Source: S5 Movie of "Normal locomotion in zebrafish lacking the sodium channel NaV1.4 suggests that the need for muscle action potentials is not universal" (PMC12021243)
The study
The authors make zebrafish lacking both genes for the muscle voltage-gated sodium channel NaV1.4 (scn4aa and scn4ab) and compare them with wild type in swimming, electrophysiology and muscle calcium imaging, to test what muscle action potentials do.

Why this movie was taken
It is the wild-type recording, made for comparison with the double knockout. It shows trunk muscle of a living 5-dpf wild-type fish, anaesthetised with BTS and mounted in agarose, with spontaneous activity induced by NMDA. Muscle fibres transiently express the calcium sensor GCaMP7a (brighter when calcium rises) from the fast-fibre mylz2 promoter; some slow fibres also express it. The authors tell fast from slow fibres by their orientation along the body axis. Colour codes fluorescence intensity (apparently the ImageJ "fire" table: dark/purple low, yellow/white high). Single panel, 64 × 64 pixels, confocal with a 5× objective; the methods give one scan every 41 ms, so 300 frames would be about 12 s. No clock, scale bar or axis label is visible in the frames supplied.

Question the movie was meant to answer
Does calcium in the trunk muscle fibres change during NMDA-induced activity, and if so when, where and in which fibres?

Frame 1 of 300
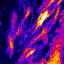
The trunk muscle at this moment is a mosaic of GCaMP7a-expressing fibres among unlabelled neighbours. Normally, spinal motor neurons release acetylcholine onto a fibre and depolarise its endplates. In fast fibres, NaV1.4 can turn that into an action potential that spreads along the membrane and into the T-tubules. There the voltage sensor CaV1.1 opens ryanodine receptors, the sarcoplasmic reticulum releases calcium, and troponin lets myosin pull; SERCA pumps then take the calcium back up. Here NMDA drives the spinal locomotor circuit, while BTS blocks fast myosin downstream of calcium, so fibres can signal with little movement. The recording asks how wild-type fibres, with NaV1.4 intact, raise calcium during this drive.

Most labelled fibres run obliquely as short, slanted strips, with one very bright and others dimmer; a few near one edge of the labelled area lie at a steeper angle. That difference may separate fast from slow fibres, but the body axis is not marked, so I cannot assign them yet. Brightness does not yet reveal activity either: a bright fibre could be high in calcium or simply rich in sensor. The fibres may be at rest or mid-transient, and only changes within the same fibre will tell.

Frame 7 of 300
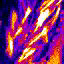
The muscle has just fired as a group: nearly every labelled fibre raises its calcium together. GCaMP7a stays near one level for five scans and edges up at frame 6 in the upper steep fibre and the oblique fibre beside it, perhaps a small release in a few fibres just before the rest. It then jumps everywhere between frames 6 and 7, about 41 ms at the stated rate. The earlier frames were therefore a pre-event baseline, with the bright fibre probably just richer in sensor. Fibres at both angles join in. They hold their positions, and the broad glowing patch beside them, perhaps autofluorescent tissue, does not change, so neither movement nor brighter illumination explains the rise.

Such synchrony across separate fibres suggests a shared command, probably an NMDA-driven burst from spinal motor neurons, followed by calcium release from the sarcoplasmic reticulum. Each fibre lights along most of its visible length, as expected if an action potential carries the signal. But a scan this slow cannot show propagation, and adult zebrafish fast fibres carry endplates along their whole length (PMC12604801), so synaptic depolarisation alone could look similar. The brightest fibres are saturated, hiding the true size of their rise.

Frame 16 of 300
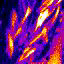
The fibres are now clearing the calcium they released together. GCaMP7a fluorescence falls step by step over about 370 ms at the stated rate, in fibres at both angles, and no second jump interrupts it. The rise took about one scan, so this is an abrupt release followed by slow recovery, as expected when the sarcoplasmic reticulum's release channels close and SERCA pumps the calcium back. The neighbouring glowing patch stays bright, which argues against bleaching or dimmer illumination.

The decline probably overstates how long calcium stays high, because GCaMP sensors let go of calcium slowly and parvalbumin in fast fibres also buffers it. Each fibre fades along its whole visible length, with no front moving from one end. The brightest fibre is still largely saturated, so its apparent persistence says little about its clearance. The steady fall suggests the motor drive has paused or weakened, though weaker continuing input could be hidden within it.

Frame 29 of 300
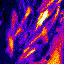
The fibres keep clearing calcium, and no new group firing refills them. Over about 530 ms at the stated rate, GCaMP7a fades gradually in fibres at both angles, with no jump that stands above the scan-to-scan flicker. The brightest fibre now joins visibly: its saturated area shrinks from the flank and tapered end to a core, so its earlier persistence was at least partly a ceiling effect. The neighbouring glowing patch holds roughly steady, so this remains a change within the muscle.

A decline shared by separate fibres suggests that the spinal command ended for all of them, leaving SERCA uptake and slow unbinding from GCaMP7a to set the tail. In other larval recordings, NMDA-driven swimming comes in episodes separated by pauses, and this may be such a pause. Individual swim beats, often tens per second, would blur together here, so the single transient could reflect one action potential per fibre or several.

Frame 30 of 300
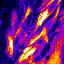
A second calcium release has begun, about 940 ms after the first at the stated rate, so the muscle was pausing between bursts of motor drive rather than finished. Within one scan, GCaMP7a jumps along two neighbouring short oblique fibres, the long thin oblique fibre and one steep edge fibre. The sarcoplasmic reticulum was therefore ready to release again, probably triggered by a new burst from spinal motor neurons. The glowing patch hardly changes, so this is not brighter illumination.

Unlike in the first event, fibres in the other half of the labelled area, including another steep one, change little; the brightest fibre is too saturated to judge. The motor neurons may be recruiting only some fibres, but the confocal builds each image line by line, so a synchronous release partway through the scan would look the same. If the remaining fibres jump in the next scan, timing is the likelier explanation. Both angles respond again, so angle does not predict which fibres fire.

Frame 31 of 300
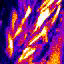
The second calcium release now looks like another firing of the whole group, not recruitment of a subset. The fibres that lagged one scan ago, including the other steep fibre, the long oblique ones and the brightest fibre's flank and tapered end, now jump together. The early responders stay high with no clear further rise, and the glowing patch is again nearly steady.

This is the result that scan timing predicted: release probably struck partway through the previous scan, after the laggards' lines had been read. The long thin fibre fits this, since the part nearest the short pair was already bright and its far end brightens only now. That is probably not a slow calcium wave, because a muscle action potential would normally cross a fibre within milliseconds. Two drive pulses tens of milliseconds apart remain possible. Repeated firing at both angles again suggests a shared spinal burst, but does not separate action potentials from distributed synaptic depolarisation.

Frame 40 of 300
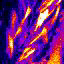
The fibres are again clearing calcium after a release that was brief and did not build into a sustained plateau. Over about 370 ms at the stated rate, GCaMP7a fades gradually in the short oblique pair, the long thin fibre and both steep edge fibres, with no renewed jump, while the glowing patch stays nearly steady. Fibres that appeared to fire one scan apart now decline together, which fits a single shared release better than two separate drive pulses.

The recovery resembles the first one, so each fibre seems to repeat the same cycle: abrupt release, then SERCA uptake, with GCaMP7a unbinding probably slowing the visible tail. The dim haze between the fibres falls too, perhaps because deeper or weakly expressing fibres took part, though scattered light could do the same. Steep and oblique fibres show no clear difference in decay, but the sensor could mask one, and the brightest fibre's core remains saturated.

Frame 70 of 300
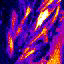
The muscle has fired a third time, more weakly, and is recovering again. The fibres first keep clearing calcium, then GCaMP7a steps up across frames 52 to 53 in the short oblique pair, the long thin fibre, both steep edge fibres and the brightest fibre's flank, lower fibres one scan before upper ones as in the second event, before fading through frame 70. The release follows the second by about 0.9 s at the stated rate, close to the earlier 940 ms spacing, so the spinal circuit is probably driving the muscle in repeated episodes; NMDA-driven swimming in spinalised larvae is also episodic (PMC4183566). Most fibres rise by only a fifth to a half as much as in the first event, so fewer action potentials or smaller endplate potentials probably reached them.

The response is also less uniform: one short oblique fibre near the lower steep edge fibre hardly rises above its preceding level. Its motor neuron may have fired less, or its release may have been too small or brief to catch. The upper steep fibre responds clearly, so recruitment still does not follow fibre angle. No fibre builds a lasting plateau, which suggests that SERCA uptake keeps pace with this drive.

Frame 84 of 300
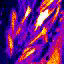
The muscle fires twice in this interval, so the drive is less regular than the once-a-second rhythm I suggested. GCaMP7a jumps between frames 72 and 75 in the short oblique pair, the long thin fibre and the upper steep edge fibre, sags through frame 82, then jumps again by frame 84. The two releases are only about 0.3 to 0.45 s apart at the stated rate, less than half the earlier 940 ms spacing. The spinal circuit has probably shortened its pause between bursts.

The second release arrives before the first has fully cleared. The upper steep fibre ends higher than at frame 75, perhaps because calcium or bound sensor is left over, though a larger release would look the same.

The short oblique fibre near the lower steep one again barely rises, and the lower steep fibre itself changes only modestly. With the glowing patch steady, this suggests that fibres differ in recruitment or release, still without following angle.

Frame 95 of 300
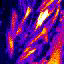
The fibres are clearing calcium after the closely spaced pair of releases, so the quick second firing did not begin a sustained run. Over about 450 ms at the stated rate, GCaMP7a fades gradually in the short oblique pair, the long thin fibre and both steep fibres, with no new jump, while the glowing patch stays bright. The spinal drive has probably paused again, this time for at least as long as the gap within the pair.

The upper steep fibre loses much of the extra signal it gained when the releases overlapped, so its high level was temporary. SERCA and calcium buffering apparently still cope with two releases in quick succession. The brightest fibre's saturated area also shrinks, and the haze beside the short pair dims, perhaps as deeper fibres recover.

The short oblique fibre near the lower steep one hardly changes. A fibre that released little has little to clear, so this supports its weak participation in the last releases.

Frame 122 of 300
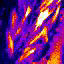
The muscle has moved from a pause into closely spaced releases that keep calcium from clearing. GCaMP7a falls to its low point around frame 104, then steps up at frame 105 in nearly every labelled fibre, about 0.86 s after the last release at the stated rate. At frame 114 the long thin fibre steps up again almost alone while its neighbours keep fading, so part of its motor supply probably fired separately. A small shared rise follows at frames 121 to 122, lower fibres one scan before upper ones, as line-by-line scanning of one release would give.

Renewed spinal bursts probably arrive before SERCA and the sensor recover, so the signal stays elevated for about 0.7 s, though below the peaks of the first two events. My remark that no fibre builds a plateau therefore held only for slower drive. The glowing patch does not brighten.

Both steep fibres and the weak oblique fibre beside the lower one take part modestly in both shared steps. The weak oblique fibre's near-silence in the previous events was therefore not fixed, and its recruitment probably varies from burst to burst.

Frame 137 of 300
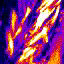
The muscle shifts from pause to a strong shared release that arrives in steps. Fibres first clear calcium through frame 129, then GCaMP7a jumps across frames 130 to 131, most in the long thin fibre and hardly at all in the lower steep one. At frame 135 it climbs further in the fibres beyond the brightest one, away from the steep pair, but not in the steep fibres, so recruitment is probably uneven at first. At frames 136 to 137 nearly every labelled fibre jumps, including both steep ones, lower fibres one scan ahead as scan timing would give, while the glowing patch does not brighten.

Three steps within about 0.25 s at the stated rate suggest that spinal bursts are now closer together, adding calcium before SERCA and buffers recover. More action potentials per fibre could do this, but so could larger synaptic depolarisations. The long thin fibre, the short pair and the fibres beyond the brightest one climb higher than in the first event, the steep fibres only about match it, and the oblique fibre beside the upper steep one stays below it. This is therefore a redistribution of recruitment as much as a larger release.

The weak oblique fibre beside the lower steep one now lights along a longer stretch, so its recent small responses reflected weak drive or release, not an inability to respond. New signal between fibres may come from dim or deeper fibres joining.

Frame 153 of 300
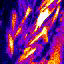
The muscle is clearing calcium after the strong stepwise release, so even this large event did not tip the fibres into sustained activation. Over about 660 ms at the stated rate, GCaMP7a fades gradually in the long thin fibre, the short oblique pair and both steep fibres. No fresh jump interrupts the fall, so the spinal drive has probably paused again, though weak remaining input could be hidden. SERCA uptake and parvalbumin buffering probably still cope with the larger load, with slow sensor unbinding stretching the visible tail.

The short oblique pair leaves saturation unevenly: one fibre stays bright while its neighbour dims. That could mean slower clearance, but more sensor or a larger hidden peak would look the same.

The weak oblique fibre shortens back to its brighter middle, and the haze between fibres fades while the glowing patch changes little. Both therefore rose and fell with the release, as expected if dim or deeper fibres took part, although scattered light could contribute to the haze.

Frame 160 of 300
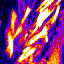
The muscle builds up to another strong shared release, and this time the fibres join in steps. They keep clearing calcium through frame 156, then at frame 157 the lower steep fibre jumps first and most, with smaller rises in the upper steep fibre and the fibres beyond the brightest one. The short oblique pair gains at frame 158 and the outermost oblique fibre at frame 159, while the upper steep fibre's main jump and the weak oblique fibre wait until frame 160, when nearly every labelled fibre jumps and the glowing patch does not.

This build-up spans about 120 ms at the stated rate, and scan timing can explain a lag of only about one scan. The spinal circuit is therefore probably recruiting motor neurons progressively, or driving repeated releases that sum; GCaMP7a's steep response could also hide small early releases in the late fibres. The two steep fibres differ in timing, so angle still does not predict recruitment.

The weak oblique fibre now lights along its length, again showing that it can release strongly. Both steep fibres and the weak oblique fibre, which saturate little, reach a higher level than at frame 137, partly because calcium had less time to clear beforehand; the brightest fibre cannot be compared.

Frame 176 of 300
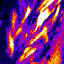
The fibres are recovering together after the stepwise build-up, so the drive probably reached them at different moments but stopped for all of them at about the same time. GCaMP7a fades over about 660 ms at the stated rate in the long thin fibre, the short oblique pair and both steep fibres, with no new jump above the flicker and a nearly steady glowing patch. The early lower steep fibre and the late upper one dim over the same period, as expected if the spinal burst ended and SERCA uptake took over, with slow sensor unbinding stretching the tail.

The short pair again leaves saturation unevenly. Repetition after two strong releases hints at a lasting difference between these fibres, such as sensor content or calcium handling, although repeated unequal drive could do the same.

The weak oblique fibre shrinks back to its brighter middle and the haze falls, so strong drive again brought only temporary calcium elevation. Saturation still hides clearance in the brightest fibre's core.

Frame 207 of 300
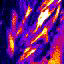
The muscle returns to a single, moderate release after the two strong ones, then recovers from it. Calcium keeps falling in the fibres through frame 186. At frame 190 GCaMP7a jumps in both steep fibres, the short oblique pair, the long thin fibre and the brightest fibre's flank, and it then fades steadily through frame 207 while the glowing patch stays nearly steady. This release comes about 1.2 s after the last at the stated rate, so the spinal circuit has probably slipped back from closely spaced bursts to slower, separate ones.

By frame 207 both steep fibres are slightly dimmer than just before the release, and the brightest fibre's saturated core is smaller. Calcium or bound sensor left from the strong events was therefore probably still draining, and SERCA uptake outpaces this slower drive. Clearance is not complete: nearly every fibre remains brighter than at the start of the recording, although the haze is almost back to its first level.

The weak oblique fibre responds, but proportionately less than the steep fibres, so its recruitment or release still varies from burst to burst. Both angles fire together once more.

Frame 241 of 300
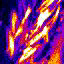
The shared firing breaks up into separate releases by small sets of fibres before the whole group fires again. GCaMP7a steps up at frames 213 to 214 in the short oblique pair and the fibres beyond the brightest one, while both steep fibres stay flat. The upper steep fibre and its oblique neighbours rise slightly at frame 220. At frame 229 the oblique fibre beside the upper steep one jumps along its length, with only small rises elsewhere. At frame 236 the long thin fibre jumps with dim neighbours that make it look broader. The gaps of about 0.25 to 0.4 s at the stated rate are far too long for scan timing. Probably different motor neurons fired in turn while most of the pool stayed quiet; unlabelled fibres in their motor units could have fired unseen.

At frame 241, about 2.1 s after the last group release and the longest such gap so far, nearly every labelled fibre releases calcium, including both steep fibres and the weak oblique one, while the glowing patch does not brighten. The spinal circuit has probably recruited the wider pool again. Electrical coupling between neighbouring fast fibres is thought to add to their synaptic potentials in zebrafish larvae (PMC11697752), but these separate releases show that coupling does not force fibres to fire together.

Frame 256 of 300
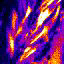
The fibres are clearing calcium after the strong group release, so the return of shared firing was again a brief burst rather than sustained drive. GCaMP7a holds or edges up through frame 243, most visibly in the upper steep fibre, perhaps from late release or the sensor still filling. It then fades over about 530 ms at the stated rate in both steep fibres, the short pair and the long thin fibre, with no new jump and a nearly steady glowing patch.

The oblique fibre that had fired nearly alone fades with the others, though its upper end stays near saturation. Its separate activation therefore did not outlast the shared burst, as expected if spinal drive paused for the whole pool and SERCA uptake took over.

The long thin fibre shrinks back to a narrow line as signal beside it fades. This fits a dimmer neighbour that joined the release and is now recovering, although the thin fibre's own dimmer flank dropping out of saturation would look similar.

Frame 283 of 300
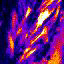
The muscle spends this interval mostly recovering, interrupted by what looks like a small release confined to a few fibres. In the short oblique pair, GCaMP7a dips by frame 261, rises along both fibres by frame 265, lower ends included, and is still partly raised at frame 269 before fading. The long thin fibre brightens slightly too, while the steep fibres and the fibre that earlier fired nearly alone show no clear rise and the glowing patch holds nearly steady.

The signal outlasts one scan, so flicker is unlikely, though the rise is modest. Probably a few motor neurons fired weakly while most of the pool stayed quiet; neighbouring fast fibres can share a motor neuron, which could explain why the pair acts together. Fibres that responded too weakly for GCaMP7a would be missed.

By frame 283 both steep fibres and the pair are dimmer than at frame 256, so calcium uptake still outpaces such sparse drive.

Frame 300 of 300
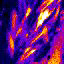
The muscle ends the recording mostly in recovery, with two small partial releases but no further group firing. At frame 286 GCaMP7a steps up only in the fibres beyond the brightest one and then fades. Across frames 298 to 299 the upper steep fibre steps up along its length, by about a third of its first jump, and stays up in the last scan, while the lower steep fibre edges up one scan earlier. The glowing patch holds steady. A few motor neurons are therefore probably still active while most of the pool is quiet.

Elsewhere the fall continues along the long thin fibre and at the bright upper end of the fibre that once fired nearly alone, and the brightest fibre's saturated core shrinks. Just before the last step both steep fibres are still somewhat brighter than at the start, so SERCA has probably not finished restoring low calcium. The last shared release of the whole group was about 2.4 s ago at the stated rate, now the longest gap between such events.

Overall, these wild-type fibres release calcium abruptly in irregular bursts, some shared by nearly all labelled fibres and others confined to a few, summing when bursts crowd together. Fibres at both angles take part, but fast and slow identities remain unassigned. The movie alone cannot show whether NaV1.4 action potentials are required; that needs the knockout comparison.

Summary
Normally, motor neurons depolarise muscle fibres. NaV1.4 can make an action potential, CaV1.1 and ryanodine receptors release stored calcium, and SERCA retrieves it. BTS blocks fast-fibre contraction downstream of calcium. Here, NMDA-driven fibres repeatedly released calcium within one or a few scans, often together, then cleared it, with GCaMP7a losing half its first rise in about half a second.

At 41 ms per scan, shared releases began near 0.25, 1.2, 2.1, 3.0 and 3.4 s. From 4.3 s, three closely spaced releases, one confined to the long thin fibre, kept calcium up for about 0.7 s. Large stepwise releases followed at 5.3–5.6 and 6.4–6.5 s, then a moderate one at 7.8 s. Between 8.7 and 9.6 s small sets of fibres fired in turn, before a last group release at 9.8 s. Further partial releases came near 10.7, 11.7 and 12.2 s. Shared timing probably reflects spinal bursts. The brightest fibre's saturation hides true peaks.

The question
The movie answers partly. Calcium clearly changes: GCaMP7a jumps in nearly all labelled fibres at frames 7, 30–31, 136–137, 160, 190 and 241, and more weakly at 52–53, 75, 84, 105 and 121–122, while the glowing patch stays nearly steady. The rises run along most of each fibre's visible length. In several events lower fibres brighten one scan before upper ones, as line-by-line scanning of one release would give. Frames 114, 213–214, 229, 236, 263 and 286 show releases confined to a few fibres.

Which fibre types respond is unresolved. Fibres at both angles take part, but no body axis is marked, so I cannot assign fast or slow identity. The movie neither measures action potentials nor tests NaV1.4's role. The companion knockout recording (S6) also shows abrupt releases shared by fibres along their visible length, so NaV1.4 is not needed for such events. Distributed endplates could be enough: in adult fast fibres the membrane lies on average 14 µm from the nearest receptor cluster (PMC12604801).

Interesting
1. Nearly every fibre is still brighter just before frame 298 than at the start, about 2.3 s after the last group release, while the haze is back to its first level and the glowing patch is slightly dimmer. Residual calcium or weak continuing input could explain it, and slow drift of the fibres or a focus change could contribute. The upper steep fibre's extra brightness at frame 300 comes from a small new step at frames 298–299. Confidence: high for the elevation, low for the cause. Stop the drive and follow recovery with a ratiometric sensor.

2. Different small sets of fibres release separately: the long thin fibre at frames 114 and 236, the short pair with distant fibres at 213–214, one oblique fibre at 229, and the fibres beyond the brightest one at 286. Yet all join group events. Probably individual motor neurons fired, though spontaneous transmitter release or fibre excitation is possible. Confidence: high for the events, low for the cause. Record motor neuron and fibre together.

3. The weak oblique fibre responds unevenly. It rises strongly at frames 7, 31, 137, 160 and 241 but hardly at 53, 75 and 84, and its strong rise at frame 31 needed no preceding build-up. Variable recruitment or calcium release could explain this. Confidence: moderate. Combine faster, unsaturated imaging with voltage recording, comparing spontaneous bursts with fixed nerve stimulation.

